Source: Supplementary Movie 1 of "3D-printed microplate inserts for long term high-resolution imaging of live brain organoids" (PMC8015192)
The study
The authors design 3D-printed plastic inserts for standard 24-well glass-bottom plates, intended to hold human brain organoids close to the glass for microscopy. They test how organoids cultured on them compare with organoids cultured without them.

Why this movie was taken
It compares culture conditions over weeks. Organoids come from human embryonic stem cells; green is GFP fluorescence from the cells (apparently the H9-GFP line, though the caption does not name it). Four panels, left to right, as labelled: No Insert (control), Insert 1 ("flat cone"), Insert 2 ("grid cone") and Insert 3 ("suspended grid"). Inserts 2 and 3 have a fine mesh at the tip; insert 3 also has a hollow space behind the mesh. Widefield automated microscopy, 2x objective, one image about every 3.5 days. Day 0 is immediately after embedding in Matrigel; plates were otherwise kept on an orbital shaker. The printed clock runs from 0 to 45 days (the caption says 50 days). 14 frames. Scale bar 1 mm.

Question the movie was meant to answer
How do the size, shape, position and orientation of organoids compare over time with each insert and without one?

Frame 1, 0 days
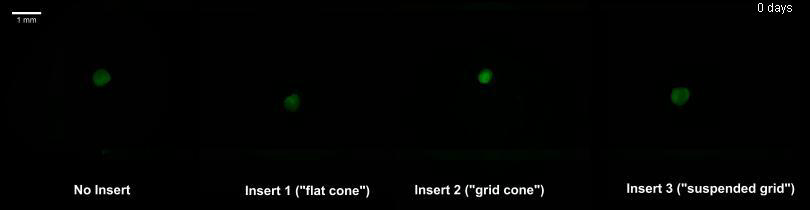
Each panel holds a human brain organoid at its start: a ball of embryonic stem cell progeny that has been steered toward neural fate and has just been embedded in Matrigel. In comparable protocols, the neural progenitors at this stage form polarised epithelia around small lumens. The laminin-rich gel supports their basal side, so that the sheets expand and fold outward into buds, where progenitors divide near the lumen and neurons accumulate further out. With no blood supply, the tissue lives on diffusion, and shaking renews the medium at its surface; growth therefore tends to outpace oxygen delivery to the core. The inserts test a trade-off: holding tissue near the glass steadies it for imaging but could limit space or medium exchange, which the meshes, and the hollow behind insert 3's, are probably meant to ease.

At day 0 all four organoids are compact, nearly round and about half a millimetre across, the grid-cone one slightly smaller, with no buds resolved. They thus begin roughly matched. GFP fills each body, marking cells of the line rather than a particular fate; widefield signal sums through depth, so its brightness cannot reveal lumens or core health. One organoid per condition also means later differences may reflect ordinary organoid variability.

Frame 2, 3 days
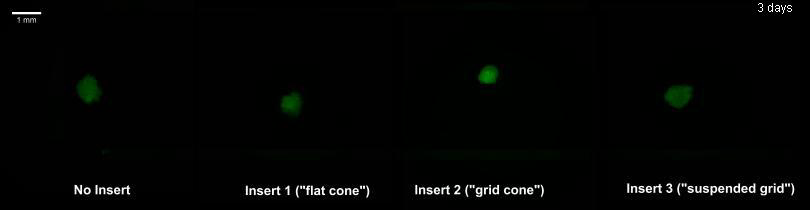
All four organoids are expanding into the Matrigel at nearly the same relative pace, each gaining about 35 to 40% in diameter. The control has grown from about 0.6 mm to roughly 0.85 by 1 mm. Its edge is now scalloped and the flat-cone organoid's is becoming uneven, whereas the suspended-grid one is angular but smooth-edged and the grid-cone one stays the smallest and most compact, with one flattened side. So lobes are starting in only some of them. The growth is probably early budding: dividing neuroepithelial progenitors enlarge and bend their sheets as fluid swells the lumens, so cell number alone need not explain the gain. In light-sheet studies of other brain organoids, Matrigel promotes such lumen growth and outgrowing buds (PMC12390842). Lumens are not resolved here, and outward migration of cells could also roughen the edge.

So far no insert has prevented early growth, and the grid-cone organoid's smaller size carries over from its start. The control has shifted by about 0.6 mm, whereas the three insert organoids have barely moved, as expected if the inserts restrain them while the free one drifts with shaking; plate repositioning could contribute.

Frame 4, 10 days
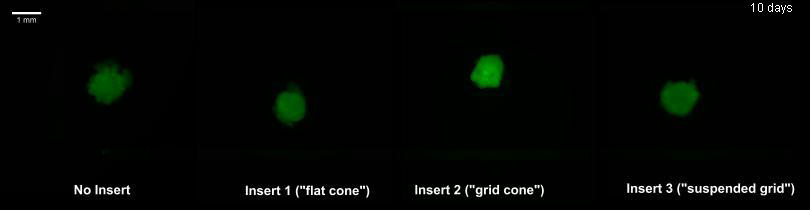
All four organoids keep adding tissue, and all four slow somewhat after day 7: the control goes from about 75 to 55 micrometres of diameter per day, the insert organoids to about 45 to 50. The control is the largest silhouette, spreading to about 1.5 mm at its widest. Continued progenitor division, accumulating neurons and swelling lumens probably all contribute. Because the control slows too, the inserts need not be the cause; diffusion limits or a slower cell cycle would act on every organoid, and widefield silhouettes miss growth in depth.

The grid-cone organoid has grown most for its size, from about 0.7 to 1.15 mm, and now matches the flat-cone one, so its early small size was not a lasting effect of the insert. Its outline has become angular, with one corner bulging by day 7, which suggests uneven budding or contact with a boundary. GFP brightens in every organoid, by roughly a third to a half, as expected when widefield light sums through thicker tissue; the grid-cone one has been the brightest since day 0.

The control's lobes are coarser and partly blurred, as if budding at several depths, while the flat-cone and suspended-grid bodies have become rounder with only small protrusions. The control shifts again, by about 0.7 mm; the insert organoids stay nearly in place, strengthening the case for restraint.

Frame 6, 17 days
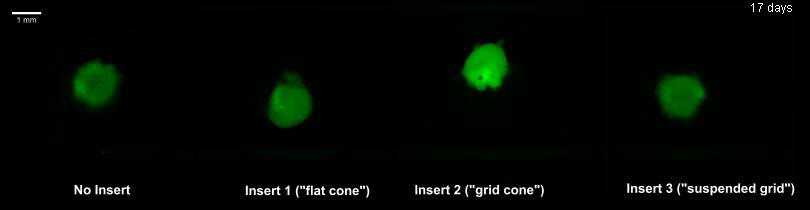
The insert organoids keep growing while the control slows, so they catch up with it. Over this week the control adds only about 40 micrometres of diameter per day, against about 65 in the flat-cone, 60 in the grid-cone and 47 in the suspended-grid organoid. The flat-cone organoid widens from about 1.05 to 1.5 mm, the grid-cone from 1.1 to 1.55 and the suspended-grid from 1.3 to 1.7, and all four silhouettes now have nearly the same area as the control's. Confinement or poor exchange in the inserts is therefore not yet limiting. Progenitor division and neuron accumulation probably drive the growth, with lumen swelling.

Growth is uneven. The flat-cone organoid enlarges a dim, blurred cluster of lobes on one side, probably buds growing out of focus. The grid-cone organoid develops a cleft between two lobes and, by day 14, small dark spots, one persisting; these could be lumens, gaps between buds or something blocking the light. The control's dimmer centre may be optical and does not show core death.

The grid-cone organoid's cleft and dark spot keep their places, so it has not visibly rotated, whereas the control moves back and forth by up to 0.9 mm.

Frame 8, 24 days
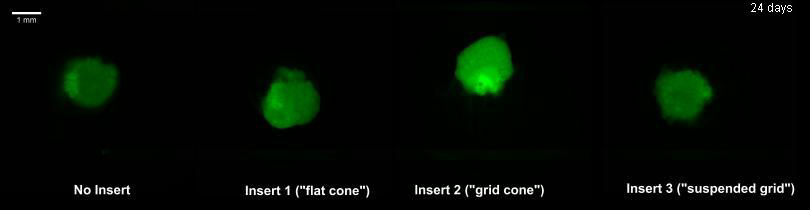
All four organoids keep growing, and the flat-cone and grid-cone ones draw slightly ahead: both reach about 1.95 mm across from about 1.6, while the suspended-grid and control organoids both reach about 1.85 and slow to about 30 micrometres per day after day 21. Progenitor division, accumulating neurons and swelling lumens probably all still contribute, and the inserts show no sign of capping the silhouette yet.

The flat-cone organoid bulges on one flank, so a shallow cleft now separates two broad lobes, probably from uneven bud expansion. The grid-cone organoid enlarges mostly away from its cleft. Its dark spot travels outward with the cleft-side tissue, making a fixed obstruction less likely, though a lumen, gap or adherent debris remains possible. GFP near the cleft stays brightest, perhaps where lobes overlap.

The control moves little this time but turns to and fro: its bright patch swings around the rim by roughly 55 degrees by day 21, then by roughly 65 degrees back the other way by day 24. It therefore rocks freely instead of spinning steadily in one direction, as a loose body on a shaker might. In the inserts, cleft, dim lobes and rim spots keep their bearings, so those organoids hold their orientation while growing.

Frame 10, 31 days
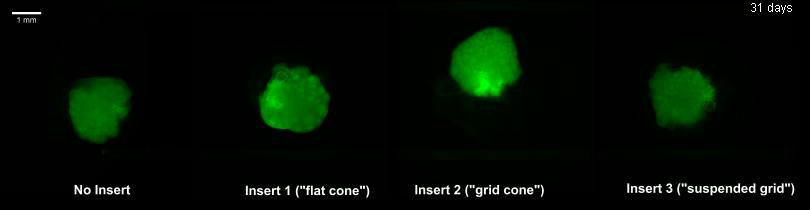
All four organoids are still enlarging, so a month in no insert has visibly capped growth. The flat-cone and grid-cone organoids reach about 2.35 mm across and the suspended-grid and control ones about 2.15, still within ordinary organoid variability. The control's gain is spread over the whole week, although its turning changes the silhouette.

The flat-cone organoid's flank breaks into many small nodules, probably buds whose progenitor and neuron layers are thickening, though sharper focus could reveal existing ones. From day 28 a dim, thin-walled ring persists at its edge, and a fainter one appears on the suspended-grid organoid by day 31. These may be fluid-filled cysts, but bubbles cannot be excluded. A very faint veil also extends beyond the grid-cone organoid's cleft, possibly outgrowing cells or a thin tissue sheet. Its dark spots are no longer clear, perhaps overgrown or out of focus.

The control travels about 1 mm. Its rim patch is lost from its former place by day 28, and a bright spot, the notch and a dim margin on the opposite side then all swing together by roughly a quarter turn by day 31, so the whole body rotates. Landmarks on the insert organoids keep their bearings.

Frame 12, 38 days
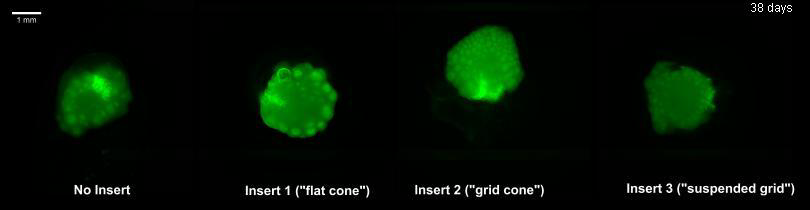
All four organoids still enlarge, but growth is slowing: the flat-cone and grid-cone ones reach about 2.6 mm and the suspended-grid one about 2.4, each gaining 0.2 to 0.25 mm, mostly before day 35. The control gains about as much and also slows after day 35, though its rolling alters the silhouette. Slower division as progenitors become neurons or diffusion limits could explain a slowdown shared by all; contact with the insert cannot be its only cause.

The flat-cone organoid's rim nodules swell into distinct rounded beads, supporting continued bud growth, around a smooth, dimmer centre that may be pressed flat or optically blurred. The control shows a similar smooth centre ringed by beads at day 38, so an insert is not needed to make one. The flat-cone ring sharpens but stays near 0.5 mm, so if it is a cyst it is not inflating much. The suspended-grid ring is clear at day 35 and no longer seen at day 38, as if a cyst or bubble had burst or slipped from view. The grid-cone organoid becomes finely nodular, and its veil brightens in the same place, which favours cells or thin tissue over scattered light.

The control's bright patch moves from its edge into its face, then brightens as nodules come into view, so it probably rolls out of plane as well as turning. A small thin-walled bulge projects from one edge at day 35; by day 38 a broader dim dome with a fine rim stands on a different side. It is probably one cyst seen from two angles, or two cysts. Insert organoids keep their orientation.

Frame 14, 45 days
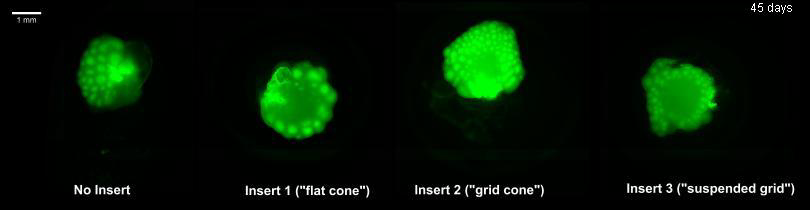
Growth has nearly levelled off in the insert organoids: the flat-cone one stays near 2.65 mm across, while the grid-cone and suspended-grid ones gain only a little over 0.1 mm. Fewer dividing progenitors, diffusion limits or contact could explain this, and depth growth is unseen. The control's silhouette creeps up to day 42 and then becomes smaller, with its longest dimension falling from about 3 to 2.5 mm, more likely because it turned a narrower side to the lens than because it lost tissue.

All four organoids brighten together after day 42, and the dim background around some of them rises too, which suggests exposure more than a shared rise in GFP expression. Nodules consequently stand out in every organoid, but their contrast against neighbouring tissue hardly changes in the insert organoids, so they probably did not form in these last days; they are probably buds or rosette-like units. All three insert organoids have a smooth central area within the beads, perhaps tissue flattened against a surface, whereas the control, now turned, shows beads across much of its face beside a bright smooth patch. Strands in the grid-cone organoid's veil now show better; they could be folded cyst wall or outgrowing cells.

The control drifts about 1 mm. Its dim, thin-walled dome keeps its side through day 42, then swings with the bright patch by roughly a quarter turn, strengthening the cyst reading and confirming that it still rotates. Insert organoids hold position and orientation to the end, without an obvious size penalty.

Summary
Each organoid is neural tissue grown from human embryonic stem cells in Matrigel. In comparable cultures, progenitors divide in folded epithelia around lumens, neurons accumulate further out, and oxygen and nutrients arrive only by diffusion. Here GFP marks cells of the line, not their fates. All four start compact, about half a millimetre across, and gain 35 to 40% in diameter by day 3, when the control's edge is the first to become clearly scalloped. All slow somewhat after day 7; the control slows most after day 10, so the insert organoids draw level by day 17. All reach about 1.85 to 1.95 mm by day 24, probably through division, neuron accumulation and lumen swelling. Growth is uneven: the flat-cone organoid forms broad lobes and, by day 31, rim nodules, while the grid-cone one grows mostly away from a cleft. Growth slows in all after day 35, and the insert organoids nearly plateau by day 45, at roughly 2.5 to 2.7 mm. Nodules are plain in all four by then, partly because the last image is brighter. Thin-walled, cyst-like structures border the control and flat-cone organoids, and briefly the suspended-grid one. The control wanders and turns throughout.

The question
The movie answers partly. Position and orientation are clearest: the control shifts by up to about 1 mm between frames and turns repeatedly, rocking one way and back between days 17 and 24 and swinging by about a quarter turn in days 28–31 and 42–45, while landmarks on the insert organoids keep their bearings within a few degrees from about day 10 to day 45. Size is similar: the insert organoids start beside the control, lag slightly at day 10, and finish as large or slightly larger, although the control's final silhouette shrinks as it turns. Shape varies, but all become lobed and nodular; smooth centres in all three insert organoids at day 45 may reflect contact, but the control had one too at day 38. With one organoid per condition, two-dimensional silhouettes and no view of the core, the movie cannot rank inserts or establish equal growth or health.

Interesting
Beads spaced roughly 0.25 to 0.35 mm apart cover much of each organoid by day 45. They could be neuroepithelial buds with a preferred size; I am fairly confident they are tissue units, less so that they are rosettes. Sectioning for SOX2, ZO-1 and TUJ1, with confocal imaging, would test this.

The control's dim dome, seen from day 35 to day 45, and the flat-cone organoid's ring have thin walls. They are probably fluid-filled cysts, perhaps choroid plexus-like: H9 organoids given abundant soluble Matrigel form thin-walled cysts positive for TTR (PMC10776236), though these were embedded. I am moderately sure for the dome, which turns with the organoid, and less for the ring, which could be a bubble. Brightfield imaging, staining for TTR and dye injection would help.

The insert organoids have smooth centres ringed by nodules. Contact with glass or insert may flatten buds or change their fate there, but defocus could do the same, and the control's smooth centre at day 38 shows an insert is not required; my confidence is low. Z-stacks, replicates at varied insert heights, and staining contact and free faces for Ki67, cleaved caspase-3 and hypoxia would separate these.

